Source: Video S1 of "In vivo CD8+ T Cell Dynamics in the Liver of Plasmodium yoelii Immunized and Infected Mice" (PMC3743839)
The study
The authors use intravital confocal microscopy of the exposed liver in anaesthetised mice to follow CD8+ T cells in naive mice, mice immunized with attenuated malaria sporozoites, and infected mice given T cells by transfer.

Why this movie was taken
It is the naive (not immunized, not infected) condition, for comparison with immunized mice. The mouse is Tie2-GFP on a BALB/c background, with GFP in vascular endothelia (green). CD8+ T cells were labelled by intravenous anti-CD8a-PE and nuclei by Hoechst (blue). The video caption lists the T cells as green and MitoTracker-labelled hepatocyte mitochondria as red, but the legend of the matching still (Figure 2A) gives the T cells as red and mentions no MitoTracker; the frames seem to fit the latter. Single panel, Z-stacks over time shown in 3D. The printed clock is overprinted in the first frame and reads 10 min 23.58 s in the last; a "Time" colour bar is at lower left. Scale bar 20 µm.

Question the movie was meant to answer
What shape do CD8+ T cells have in the liver of a naive mouse, and how, if at all, do they move?

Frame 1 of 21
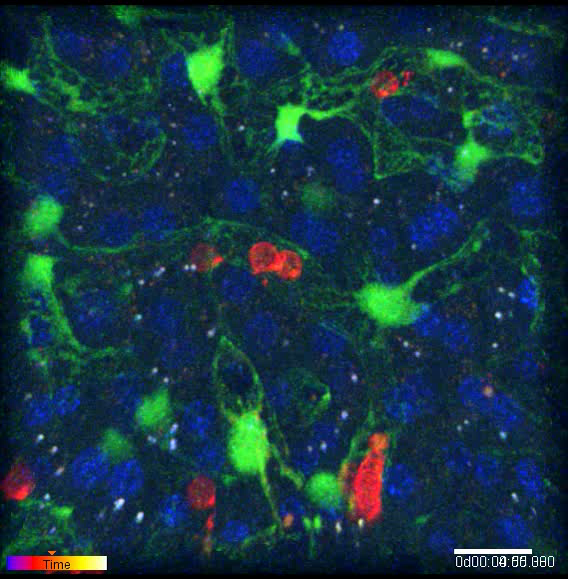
This is the living liver's capillary bed, where slow blood flow brings lymphocytes into close contact with the vessel wall. Tie2-GFP marks the sinusoidal endothelium: the cells have swollen, GFP-rich bodies, probably around their nuclei, and spread thin, lacy sheets that outline the sinusoids. Between them lie hepatocytes, recognisable by large, round Hoechst-stained nuclei, sometimes paired as expected for binucleate cells. Anti-CD8a-PE was given intravenously, so it mainly reports CD8-bearing cells that blood can reach.

In other work, CD8+ T cells patrol sinusoids by crawling on the endothelium, and after sporozoite immunization they can find infected hepatocytes. Here, with no immunization or infection, the experiment asks for the baseline: are these cells rounded and passive, or polarised and crawling?

Most CD8a-labelled cells are round, about 7–9 µm across, close to the size of resting lymphocytes, with no clear leading edge. Several lie beside GFP-positive walls, including two touching each other, consistent with lodging in sinusoids. One differs: a bright body just over 20 µm long, ending in a knob, lies along an endothelial strand beside a dimmer labelled patch. It could be a stretched T cell, touching cells, or a CD8a+ dendritic or antibody-laden Kupffer cell. This image is probably not the true start, because its clock is printed over itself, zero and about 4 min 55 s together, and its time marker sits near mid-scale; it shows shapes, not the baseline or any movement.

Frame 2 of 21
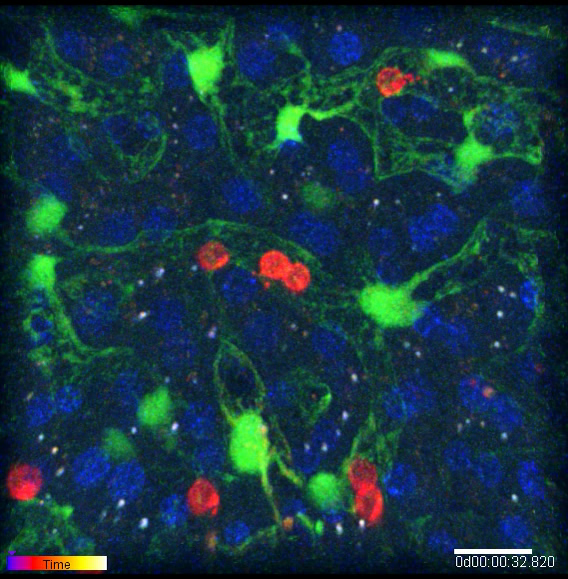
The resident CD8⁺ cells are round, unpolarised and lodged beside Tie2-GFP endothelium at the earliest dated time, 33 s. The opening image carries a later time mark, so differences between it and this frame cannot be read as forward movement; this frame is the baseline.

In the central sinusoid two round cells touch, lying end to end along the vessel above a small PE-labelled fragment, with a third round cell nearby. The lone cell in the upper sinusoid is round but carries a short, beaded PE-positive projection, and the cell near the lower edge has a PE-bright lobe on one side. None has the stretched body and trailing tail expected of a crawling T cell.

In the lower right sinusoid there are two lymphocyte-sized cells in contact, not one long body: a dimmer one, and a brighter one whose PE is concentrated in a crescent along its outer side. Such a crescent could be CD8 gathered on one face of the cell or membrane seen edge-on against the vessel wall. Whether adhesion or a narrow lumen keeps these cells here cannot be told from one time point.

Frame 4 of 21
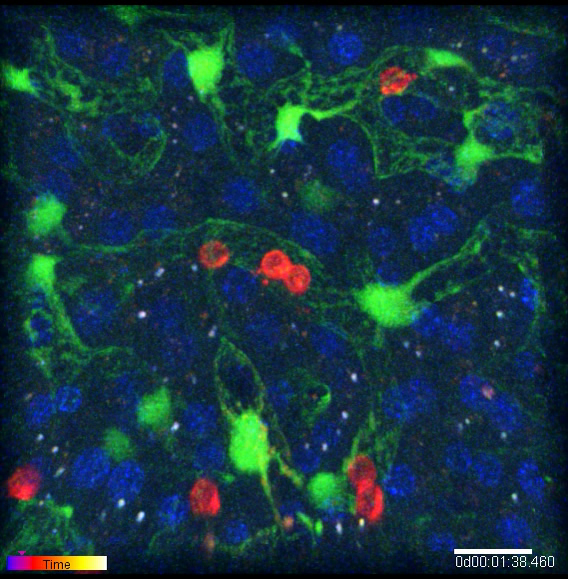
The CD8⁺ cells are being held in place: over 66 s every labelled cell keeps its position beside the same endothelium, with displacements of about 1 µm or less. Activated CD8⁺ T cells in mouse liver average about 2.5 µm per minute [PMC9580869], a crawling cell in this study's immunized liver (Video S2) covers about 11 µm per minute, and blood would sweep a free cell out of view within seconds. These cells are therefore probably retained by adhesion to the sinusoid lining or by a snug fit in its narrow lumen, although locally stalled flow is also possible.

The touching pair stays joined and still, moving by only a few tenths of a micrometre. Its cells show PE-bright rims around dimmer centres, as expected for CD8 on the surface of a rounded lymphocyte.

The lone cell in the upper sinusoid becomes more angular and its centre shifts about half a micrometre toward its small PE-positive projection. That could be slight membrane activity, but a small focus change would look similar, and it has not produced crawling.

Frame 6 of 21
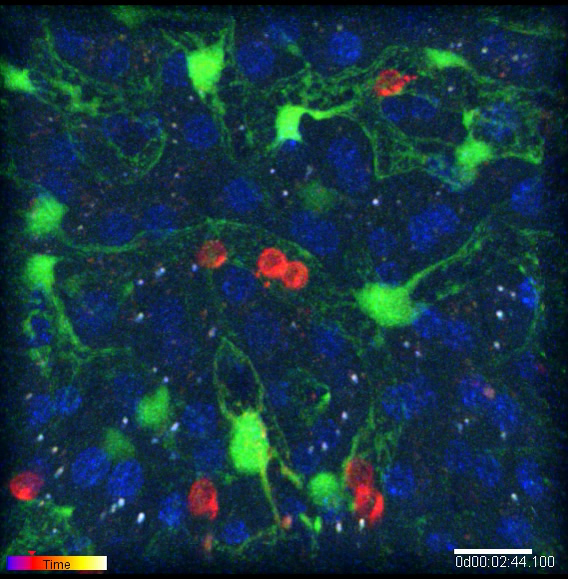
The CD8⁺ cells are still held in place: over another 66 s, none leaves its stretch of sinusoid and most move by less than about 1 µm. They also remain largely rounded, so this interval shows no sustained crawling.

The upper touching pair slips about 1 µm along its sinusoid and turns slightly, while the endothelium and the PE-labelled fragment beneath it hold still. The cells stay joined, so they are probably loosely tethered and shifting as a unit in weak or pulsing flow, although slight active movement is possible.

The lone cell in the upper sinusoid is the least rounded. Its body lies about 1 µm farther from its small projection, whose tip has barely moved, so the cell looks slightly longer. The projection is therefore not a leading edge pulling the cell forward, as the earlier shift toward it might have suggested; it could be a membrane tether or a small rear attachment, but a focus change could mimic some of this.

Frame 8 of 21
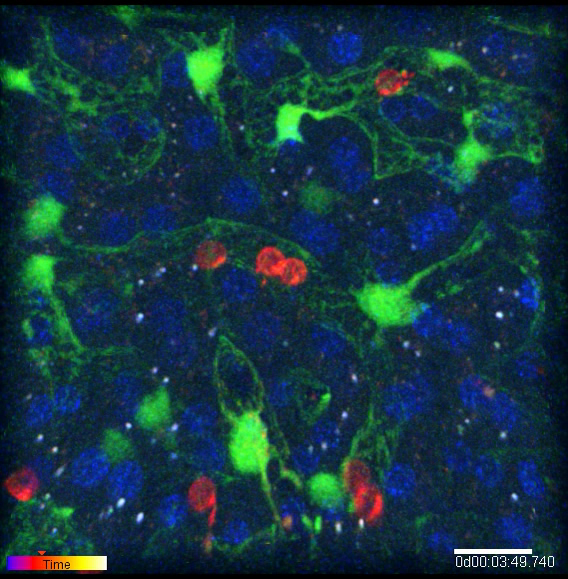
One CD8⁺ cell has broken from the resting shape: the cell near the lower edge, which had a PE-bright lobe on one side, now has a rounded body with a thin PE-positive strand about 6 µm long reaching toward a faint labelled patch already present below it. Its body shifts only about 1 µm the other way, so it has changed shape without travelling.

The strand could be an actin-driven protrusion probing the sinusoid, a trailing uropod, or a membrane tether drawn out between the cell and an attachment point, perhaps by flow. Movement of the body should help separate these: following the strand would favour a leading protrusion, whereas moving away would fit a uropod or tether.

The other CD8⁺ cells remain at their places beside the endothelium. The central pair slides a further 0.6 µm in the same direction as in the previous interval and pivots a few degrees, while the PE-labelled fragment beneath it holds nearly still. So the pair is creeping as a unit, at well under 1 µm per minute, which fits a loose tether nudged by flow or weak active movement. The leftmost cell becomes more angular but hardly moves.

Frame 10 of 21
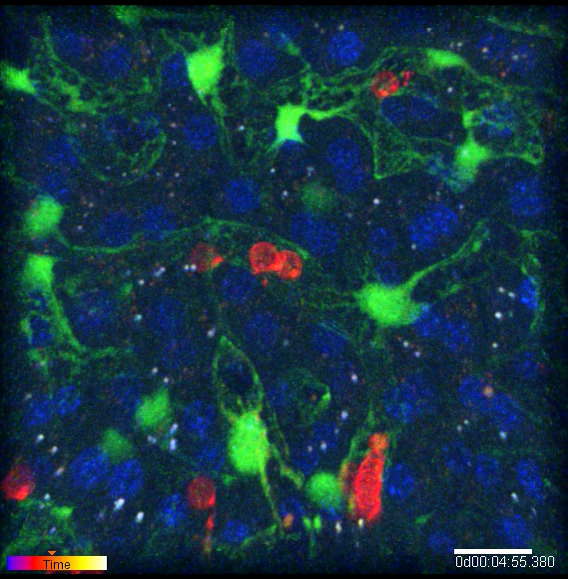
Blood has probably brought a new CD8⁺ cell into the lower right sinusoid, where it is squeezing past the two residents. A PE-labelled body just over 20 µm long, brighter than most of the cells it covers, now lies along the Tie2-GFP strand and ends in a small knob. The residents appear to be still there: the dimmer one sits beside the long body, narrowed and displaced toward the neighbouring endothelial cell, and the crescent of the other still edges the long body's lower end, in its old place. One of the residents could instead have stretched, but that would not explain the extra bright material. The long shape means the lymphocyte has deformed to fit a narrow, occupied lumen, pulled by its own cytoskeleton or pushed by flow. A single image cannot say which way it travels or whether the knob is its front or its rear.

Elsewhere, the central pair slides about 2 µm in the same direction as before and the cell beside it shifts about 1 µm. The uppermost cell sits about 1 µm farther from its PE-positive fragment and a gap now separates them. The lower cell's strand has also parted from the cell, leaving a PE-positive remnant that the body has not followed, which argues against a leading protrusion.

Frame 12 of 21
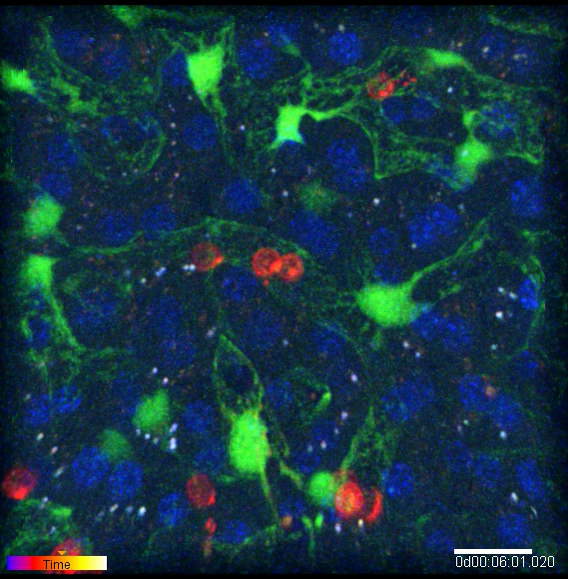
The newly arrived CD8⁺ cell in the lower right sinusoid has pulled in its long shape and moved on: about a minute later the body just over 20 µm long is a bright, round cell 8–9 µm across. Its centre lies roughly 6–7 µm away, toward the neighbouring endothelial body and opposite to the knob. The knob was therefore at the rear, as a uropod would be, if the cell was crawling; part of the shift is simply the drawing-in of that rear end, and flow could also have pushed it through. The two residents reappear around it, one as a dim cap under the endothelial strand, the other as a dim body edged by its unmoved crescent, so three cells now share this stretch. The Tie2-GFP sheet that the long cell vacated looks intact.

The uppermost cell sits about 1 µm farther from its PE-positive fragments, now a short trail, and has a ragged outline. That fits membrane left behind on the wall or shed. The lower cell still has not followed its detached strand.

A labelled cell has become visible at the lower left edge, from outside the field or another depth. The central pair shifts back by about 1 µm and stays joined.

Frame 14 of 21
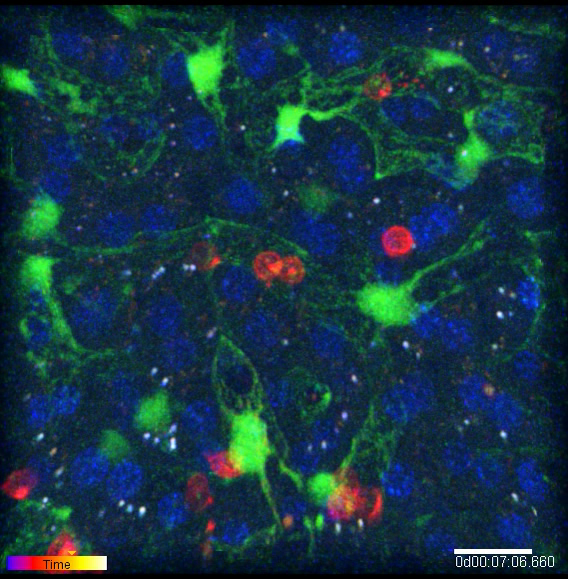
Blood is probably delivering more CD8⁺ cells into the sinusoids. Within 66 s, a round cell about 9 µm across with a PE-bright rim appears above the large endothelial body right of centre, and an angular one beside the endothelial body at lower centre. The longer-resident central pair and lower cell remain in place, so neither supplied the arrivals. The round one stands more than 25 µm from the nearest labelled cell seen a minute earlier, too far for typical crawling, and the surrounding nuclei and Tie2-GFP walls are unchanged, making a focus shift unlikely. Flow therefore probably continues in at least some sinusoids, weakening stalled flow as a general reason for the stillness. The round cell looks passively arrested; the angular one may be squeezed against the wall.

In the lower right cluster, the cell that had rounded up moves about 1 µm farther from the residents, loses its neat outline and begins to overlap the neighbouring endothelial body, while the crescent of the resident beside it holds still. The cell is therefore still deforming and shifting, not simply lodged. The uppermost cell shifts about half a micrometre farther from its now fainter, scattered fragments, supporting membrane shedding over an intact tether.

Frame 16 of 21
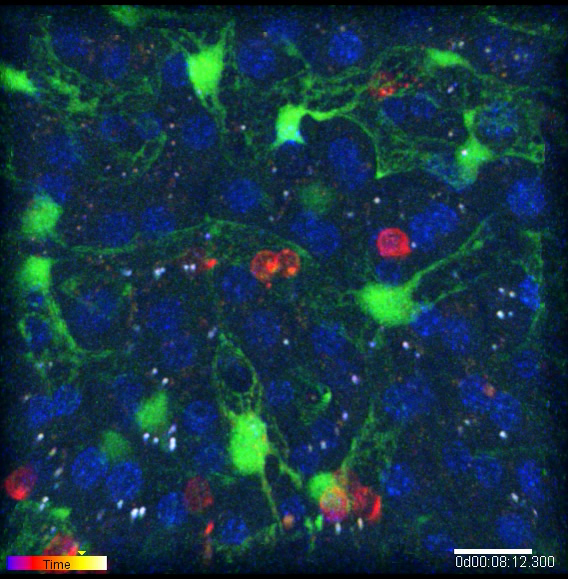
CD8⁺ cells are staying, leaving and, in one case, slowly moving, so contact with naive sinusoids can be brief. The angular cell that arrived beside the lower central endothelial body is gone 66 s later, while that Tie2-GFP body and nearby nuclei remain. It stayed for roughly two minutes at most and was probably released into flow, although a move out of the imaged depth is possible.

In the lower right cluster, the later arrival has rounded up again and moved about 2 µm farther in the same direction, now partly overlapping the neighbouring endothelial body. The resident's crescent beside it has shifted by only about half a micrometre. Steady travel past still neighbours suggests slow crawling, though gradual pushing by flow would look alike.

The other newcomer has shifted about 1 µm and gained a blunt corner, so it is probably adherent or snugly held. The central pair stays joined but pivots by nearly 20°, its right-hand cell rising around its partner, and the lower cell has not followed its detached strand remnant. The uppermost cell keeps a dim, rounded outline with PE-bright spots along one edge and shifts slightly less than 1 µm back toward its specks.

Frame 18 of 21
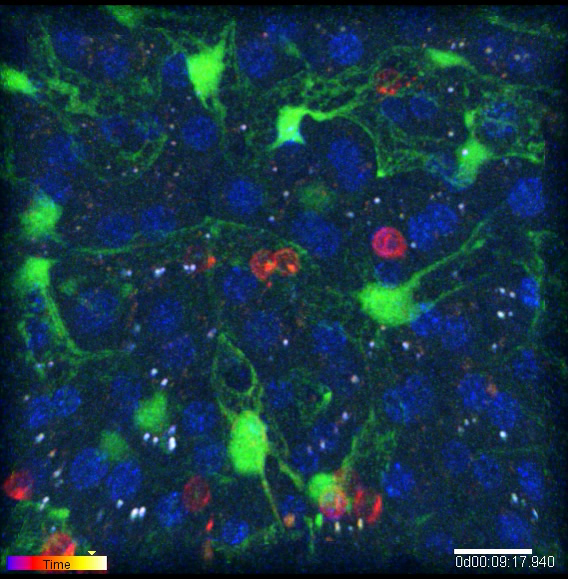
Most CD8⁺ cells stay arrested for another 66 s: no labelled cell visibly arrives or leaves. The newcomer above the large endothelial body shifts only about 1 µm and largely loses its blunt corner, so that corner was not a lasting leading edge; it was probably a brief membrane deformation or pressure from the vessel wall. Its centre carries Hoechst signal inside a PE-bright rim, supporting a nucleated lymphocyte. Having stayed for at least two minutes, it is probably adherent or snugly held.

The slowly travelling cell in the lower right cluster gains less than 1 µm this time, still in the same direction, and stays round. Such pauses are compatible with hesitant crawling and with passive creep.

The uppermost cell moves about 1 µm back toward its remaining specks, so its earlier retreat was not directed travel. Its rim is dim, with brighter spots along one edge.

The central pair stays joined, with PE concentrated in patches, including one at their contact. These may be antibody-clustered CD8 or overlapping membranes, so they do not establish signalling between the cells.

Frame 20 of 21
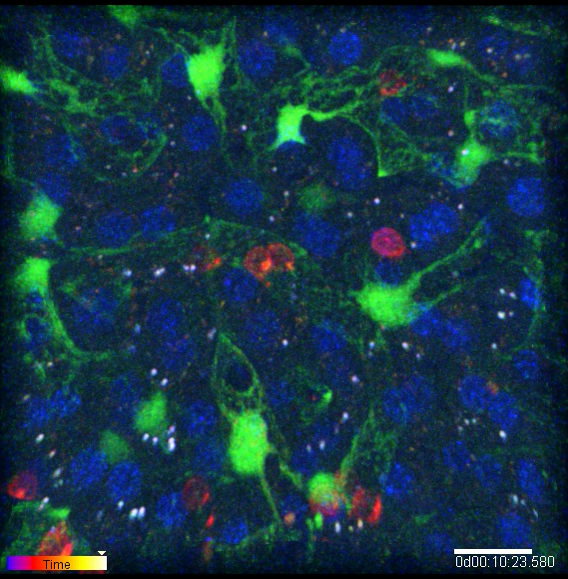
Most CD8⁺ cells end the recording as they spent it, held in the sinusoids with small shape changes, but one has kept moving. The cell that came to the lower right cluster shifts another 2 µm and now largely overlaps the neighbouring endothelial body. Since it rounded up at 6 min 1 s it has travelled about 6 µm in one direction, roughly 1.3 µm per minute, while the crescent of the resident next to it hardly moved. That is slow, persistent travel without an elongated body; weak crawling fits best, but passive pushing is not excluded.

The central pair moves together by 1–2 µm while its PE-labelled fragment and the nearby endothelium hold still, and its PE-bright patches move with it. That fits two joined cells loosely tethered and nudged by flow, though weak active movement is possible. The newcomer becomes oval, with a small point on one side, but its centre barely shifts; after at least three minutes it is more likely adherent or snugly held than polarised for migration. The cell at the lower left edge has extended farther into the field with a pointed tip, so it too is changing shape or moving.

By the 10 min 23.58 s clock, this is the movie's last time point. Whether adhesion or lumen size holds the still cells, the movie cannot tell.

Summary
Blood delivers CD8⁺ lymphocytes into narrow sinusoids, where the Tie2-GFP endothelium can hold them by adhesion or simply by a snug fit. The opening frame repeats the 4 min 55 s image and each later image is shown twice, so the record is ten time points 66 s apart, from 33 s to 10 min 24 s. The residents were rounded, unpolarised and beside endothelium, and stepped by about 2 µm or less between time points. The central pair stayed joined, crept to and fro, ended 4–5 µm from its start and pivoted by about 40°. At 3 min 50 s the lower cell had a PE-positive strand about 6 µm long, which had parted from it by 4 min 55 s. At 4 min 55 s a new, bright cell just over 20 µm long squeezed past the two residents of the lower right cluster. By 6 min 1 s it had rounded up 6–7 µm farther on, and by the end it had moved about 6 µm more, beside a neighbour that stayed put. A cell entered at the lower left edge by 6 min 1 s. By 7 min 7 s two others had appeared; one was gone at 8 min 12 s and the other stayed. The endothelium kept its arrangement throughout.

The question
CD8⁺ cells in this naive liver are mainly rounded and nearly stationary. The clear exception stretched, rounded up and then travelled at about 1.3 µm per minute. The movie answers clearly for shape and for the lack of fast crawling (frames 2–8 for the residents), and partly for movement: frames 10–20 show one slow, persistent mover, while arrivals and a loss (frames 10–16) suggest transport by flow that was not itself seen. In the study's Pyfabb/f(−)-immunized liver (Video S2), a long, labelled cell crawls at about 11 µm per minute, although a round labelled cell there stays put. About a dozen cells in one naive mouse cannot establish how large the difference is. CD8α is not exclusive to T cells, and the antibody itself might alter behaviour.

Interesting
1. The long cell at 4 min 55 s looks like a newcomer, not a stretched resident: both residents remain beside it, and it is brighter than most of the material it covers. It then moved away from its knob, as a crawling cell with a rear uropod would. I am fairly sure of the extra cell and its later travel, unsure of the force. Faster imaging with an F-actin reporter and a plasma flow tracer would separate crawling from pushing.

2. PE-positive strands and specks remained near two cells that had pulled away from them or did not follow. They could be tethers or shed membrane, perhaps from gripping the endothelium. I am fairly sure of the fragments, unsure of their origin; a membrane-targeted reporter in T cells, without anti-CD8, would exclude antibody aggregates.

3. Most residents lost about half to two thirds or more of their PE signal and became patchier, while newcomers arrived bright and then also dimmed. Bleaching explains the dimming simply and supports the newcomers' arrival from outside the imaged volume; the patchiness could reflect antibody-driven CD8 clustering or uptake. Confidence is moderate for the pattern, low for its cause. Fab fragments and intermittent illumination would test this.

